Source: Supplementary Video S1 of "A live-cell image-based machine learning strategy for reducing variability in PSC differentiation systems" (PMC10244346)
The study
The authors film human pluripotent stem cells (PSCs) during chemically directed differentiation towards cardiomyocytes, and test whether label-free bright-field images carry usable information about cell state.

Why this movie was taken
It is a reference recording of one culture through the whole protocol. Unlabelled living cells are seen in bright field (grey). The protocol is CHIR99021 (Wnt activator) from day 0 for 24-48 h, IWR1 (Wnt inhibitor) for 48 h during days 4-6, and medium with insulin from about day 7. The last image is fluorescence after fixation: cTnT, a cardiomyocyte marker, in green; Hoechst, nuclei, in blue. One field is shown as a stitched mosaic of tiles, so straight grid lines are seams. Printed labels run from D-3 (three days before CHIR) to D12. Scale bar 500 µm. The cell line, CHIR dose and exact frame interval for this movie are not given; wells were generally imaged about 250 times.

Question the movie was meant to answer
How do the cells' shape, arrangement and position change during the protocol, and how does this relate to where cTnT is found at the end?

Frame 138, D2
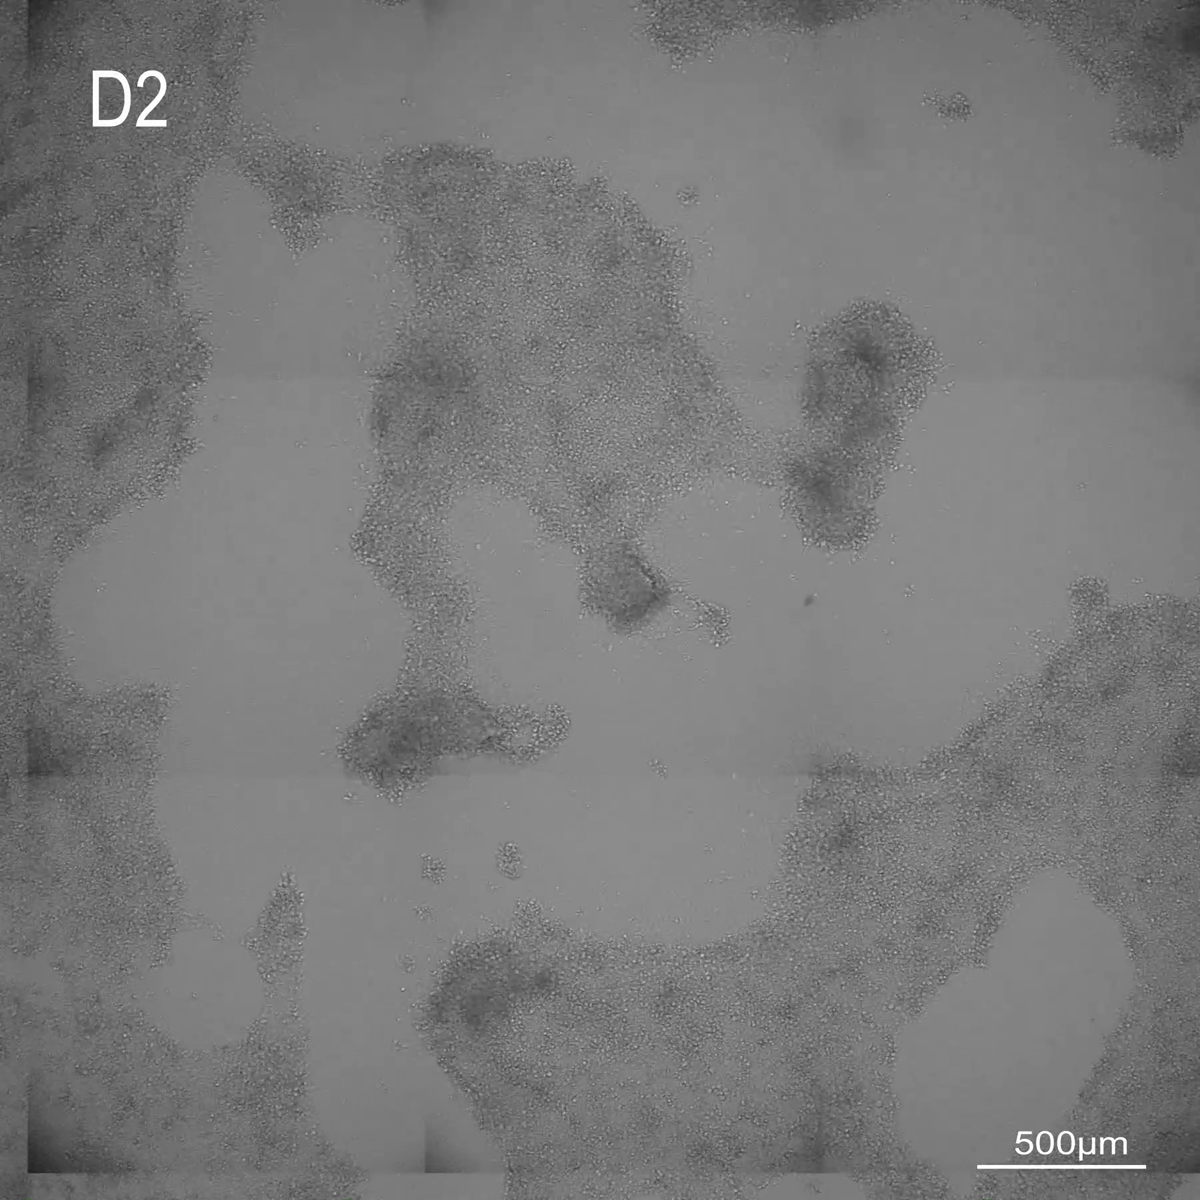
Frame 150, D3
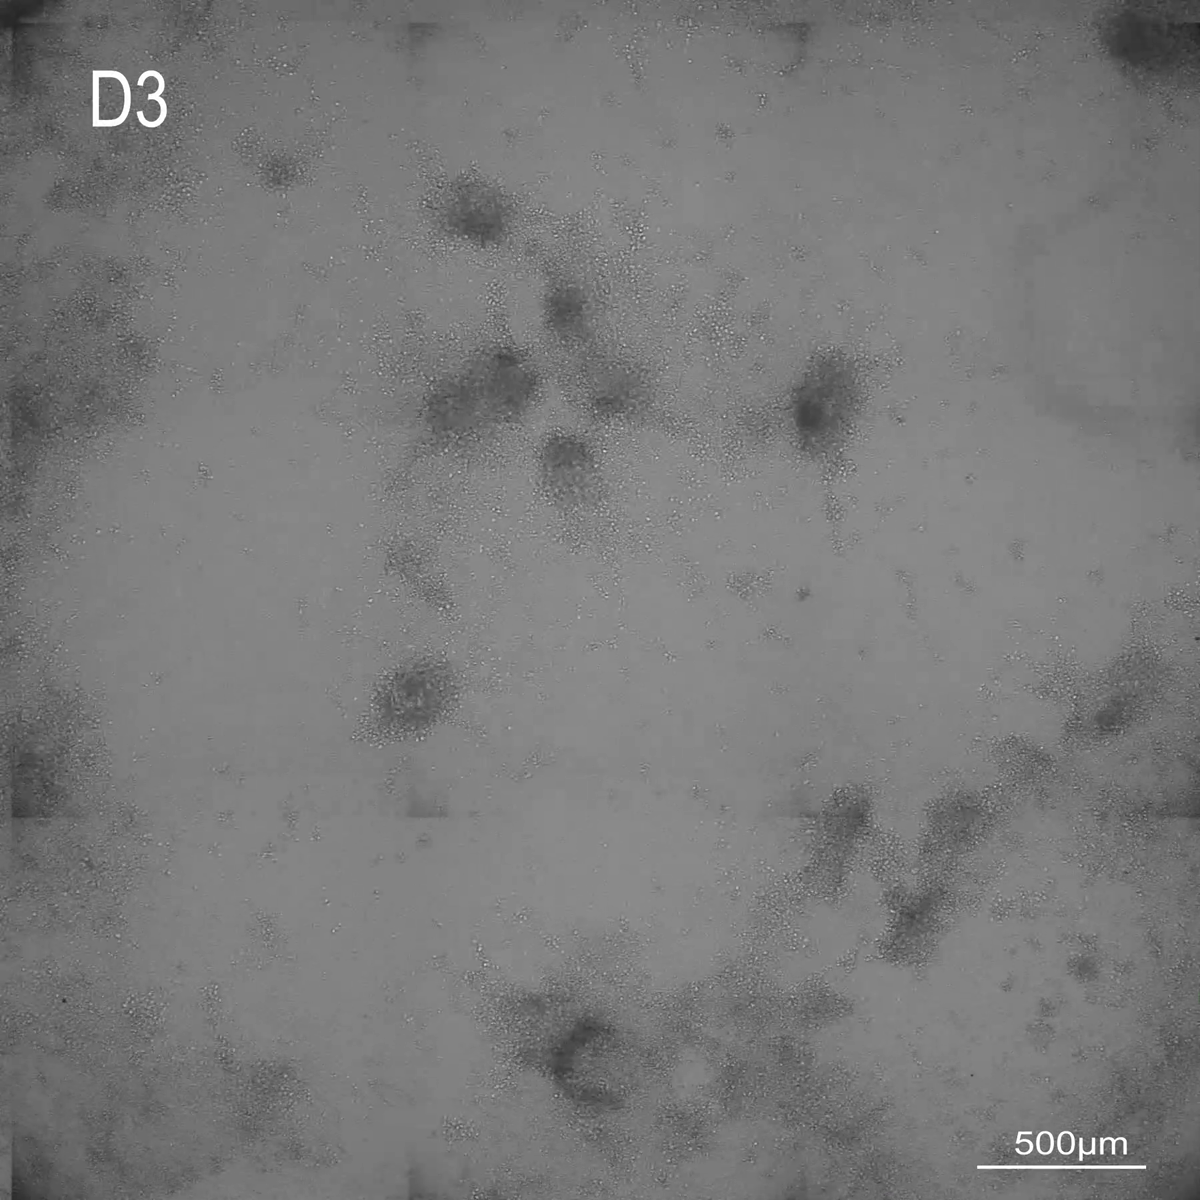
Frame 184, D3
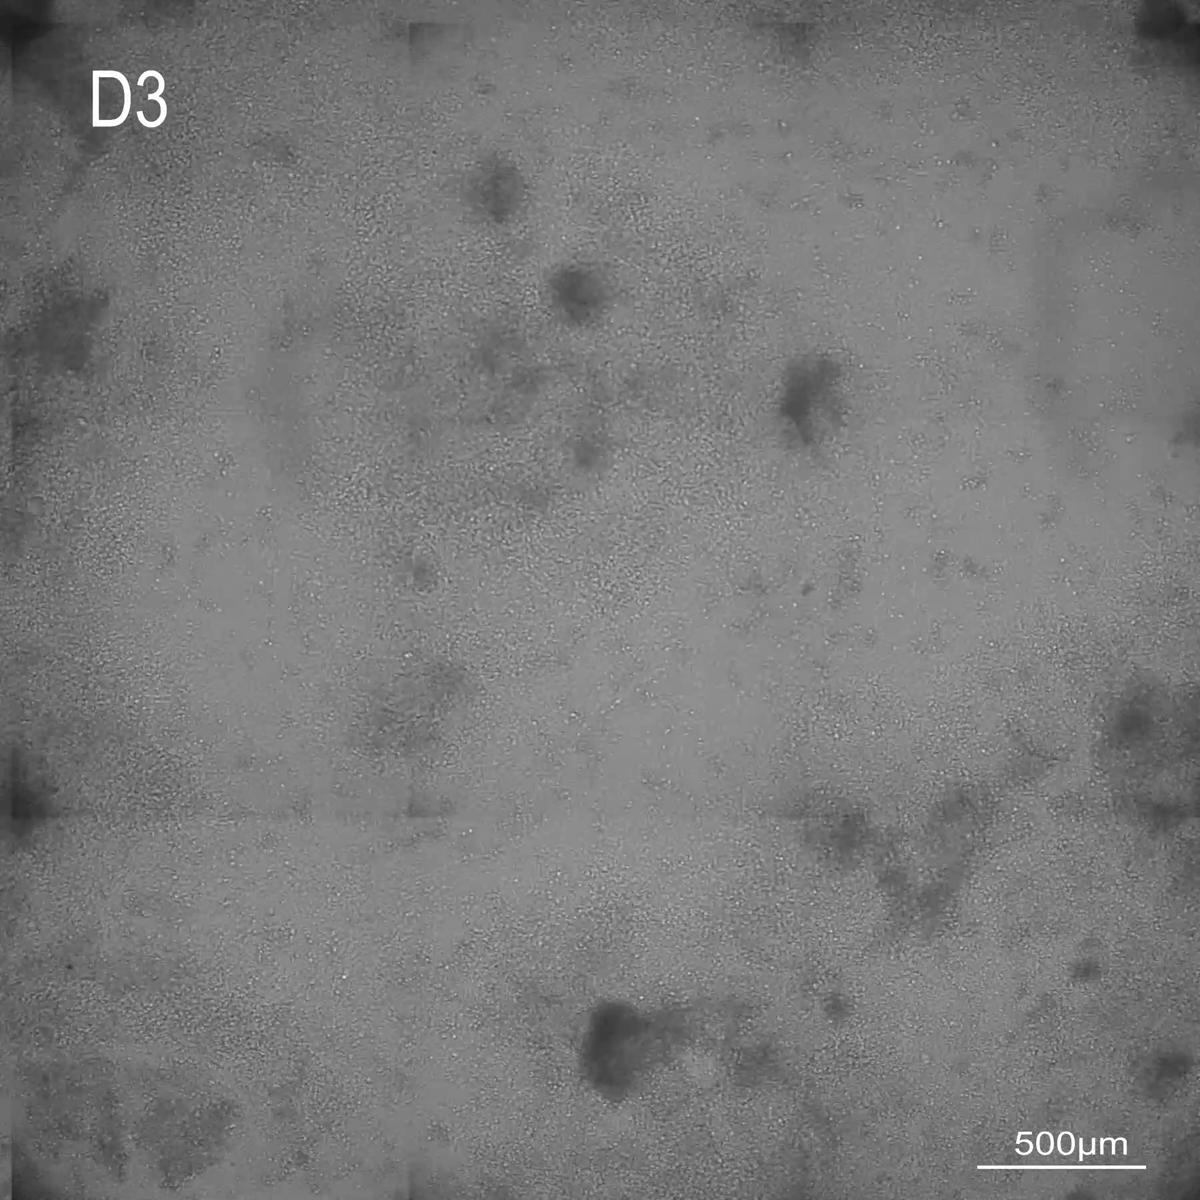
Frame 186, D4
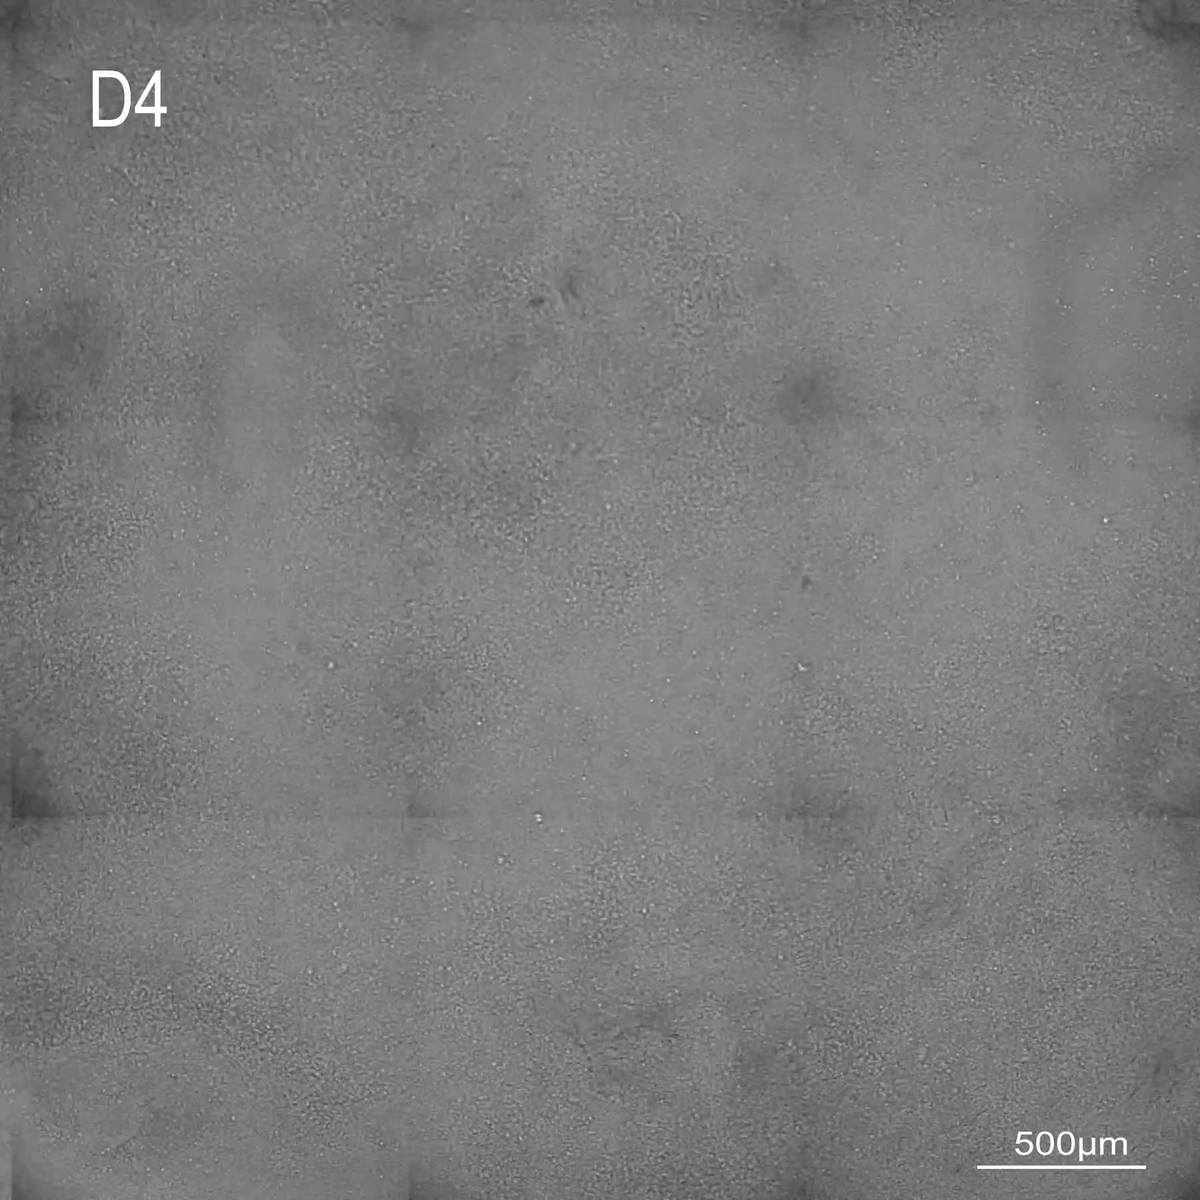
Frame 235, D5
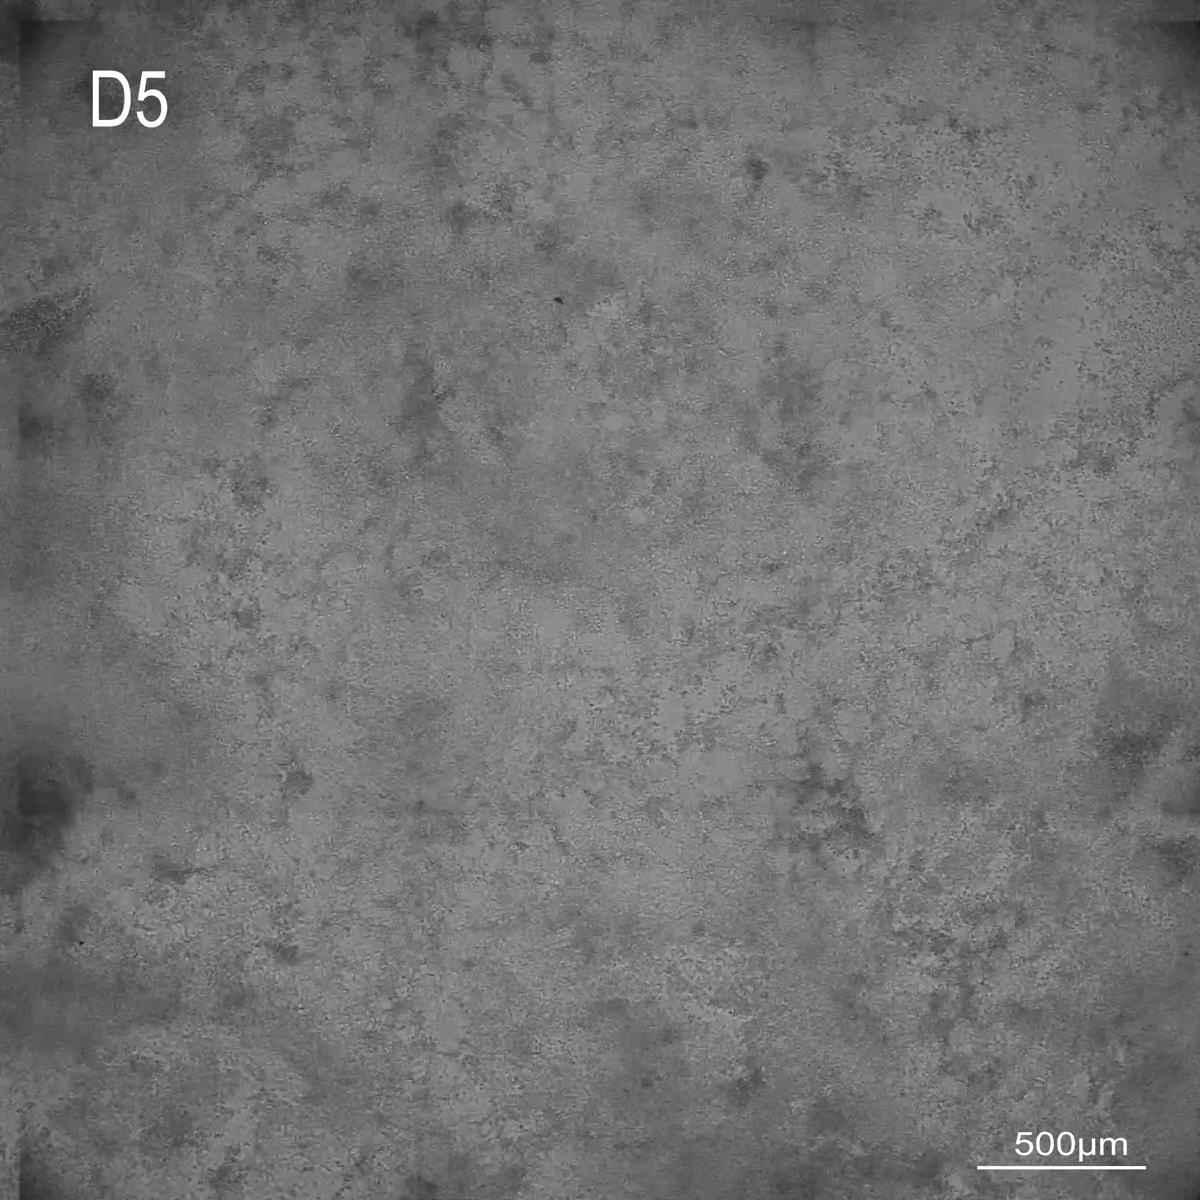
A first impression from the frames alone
The final cardiomyocyte network is close to a negative print of the D2 sheets. Seen: at D2 the cells form sharply bounded sheets around bare gaps. At D12 the main cTnT sheets lie over the former gaps (upper left, upper right, right of centre, lower left), while the central sheet, left margin and much of the lower-right sheet fall in cTnT-poor tissue. My earlier overlay found about 68% of former gap area cTnT-positive, against 35% of former sheet area, more contrast than mirrored or shifted controls gave. Established: CHIR response depends on local density. Inference: cells that entered low-density ground during or after the CHIR pulse met a more suitable Wnt dose, more space or a different neighbourhood, while crowded sheet tissue took other fates. The background says colony arrangement may matter but does not predict an inverted map. This is one well in detail, with field shifts to correct and no cell tracking. Another well in the study shows the same tendency more weakly.

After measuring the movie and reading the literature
Heart cells end up in the early gaps
In this stem-cell culture, the heart-muscle cells found at the end are about twice as common over ground that was bare between colonies on days 1 and 2, and the authors have already reported and measured this.

Two tests that the full claim needs are missing: no cell can be followed, and the last bright-field image could not be registered directly to the stain. What is confirmed is a positional enrichment, in 2 of 2 testable wells.

On days 1-2 the cells form sharply edged sheets with bare ground between them, and by day 3 that ground is covered. At day 12, using the cTnT-only image and the day-2 map, 56% of former gap and 27% of former sheet is cTnT-positive. At a lower threshold the figures are 67% and 35%, close to the first reader's. None of 2,749 shifted or mirrored day-2 maps gave as large a difference; for the fainter day-1 map about one did. Former gap exceeds former sheet in 8 of 9 blocks of the field with the day-2 map, 7 of 9 with day 1.

'Negative print' is too strong. A third of the cTnT area lies over former sheet, the top-right block goes slightly the other way, and one wide gap patch is only 11% positive. The field jumps by over 20 pixels in 3 of 12 frame pairs compared. The contrast holds without correction and peaks at a small offset, whose vertical direction agrees with the jumps but whose horizontal direction does not.

S3, a whole well, repeats it: 29% against 6% after registration, 15% against 8% before; all four quadrants and 55 of 67 gaps agree. The best of 16 rotated or mirrored maps reached 7 points against 23. Yet only 43% of its cTnT area lies inside former gaps. The other three movies cannot test the claim.

The likely biology is that colony-edge cells move out and more often become heart muscle, while cores of large sheets more often fail. Gap filling and the final enrichment are seen; the fate of the edge cells is inferred; the cause (edge-biased Wnt signalling, lower density, freedom to migrate) is untested. Later condensation of the tissue probably contributes.

This is already in the source paper. It cites Videos S1 and S3 for it, carries a gap outline to the final cTnT image (Fig. 5a) and plots cTnT area in cell-free and cell-containing regions, about 0.40 against 0.14 in five wells (Fig. 5b). Fig. 1d marks the areas too. It then reports that smaller colonies raise efficiency from 21.6% to 88.8%, and its discussion offers the Wnt and migration explanations. The other figures do not plot it.

What remains here is controls and a distance profile, not new biology. A drop in cTnT deep in wide gaps rests on one patch in one well, and S3's smaller gaps show the opposite trend.

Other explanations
1) Chance overlap or misregistration. For: field jumps, failed direct bright-field to cTnT registration, and about 1 of 2,749 D1 control maps as large. Against: 0 of 2,749 for D2, and S3 repeats in 4 of 4 quadrants. Likelihood under 0.03. 2) Sorting after fate choice: cardiomyocytes form anywhere and later gather or condense. For: sheets contract into clumps by D3; S3 tissue is a condensed network by D9; much cTnT in S3 is outside the gaps. Against: the early map is still readable at the end. Not tested directly. Likelihood 0.2 as main cause, probably a contributor. 3) Poor antibody penetration or focus in thick core tissue. For: Hoechst haze in cTnT-poor areas. Against: bright cTnT lumps occur elsewhere in the field. Not tested. Likelihood 0.07. 4) Death or loss of cells from cores, or a different fate there; not separable here. Likelihood 0.15 as a contributor.

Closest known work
Nearest: PMC10244346 (opened, the source): same movie, same measurement, same reading. It uses the 0 h map; in the passages and figures seen it gives no distance profile and no shifted-map controls. Nothing biological is left as new. PMC10064534 (opened in part): releasing iPSC colonies from a ring barrier induces edge migration, with mesoderm and endoderm markers towards the edge; the idea is the same, but no cTnT endpoint in the part read. PMC5155150 (opened in part): bulk density with CHIR sets endoderm, precardiac or presomitic fate; a bulk effect, not a map within a well. PMC5989659 (opened in part): confluency and cell cycle alter CHIR response and cardiac yield; no gap map in the part read. PMC8563935 (listing only): cardiac differentiation from low density.

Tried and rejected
Direct bright-field D12 to cTnT registration by texture or brightness: no usable peak. First sheet mask over-fragmented at lower right, replaced by a lower threshold with closing and hole filling. Bright Hoechst blob as a driver of the green signal: the cTnT-only image was used, and masking the blob changed little. Reading the S1 offset as fully explained by field jumps: only the vertical direction agrees. A margin band as a new result: two contradictory patches in S1 and the opposite trend in S3. 'Negative print' as a description of S3: only 43% of cTnT area is in gaps.

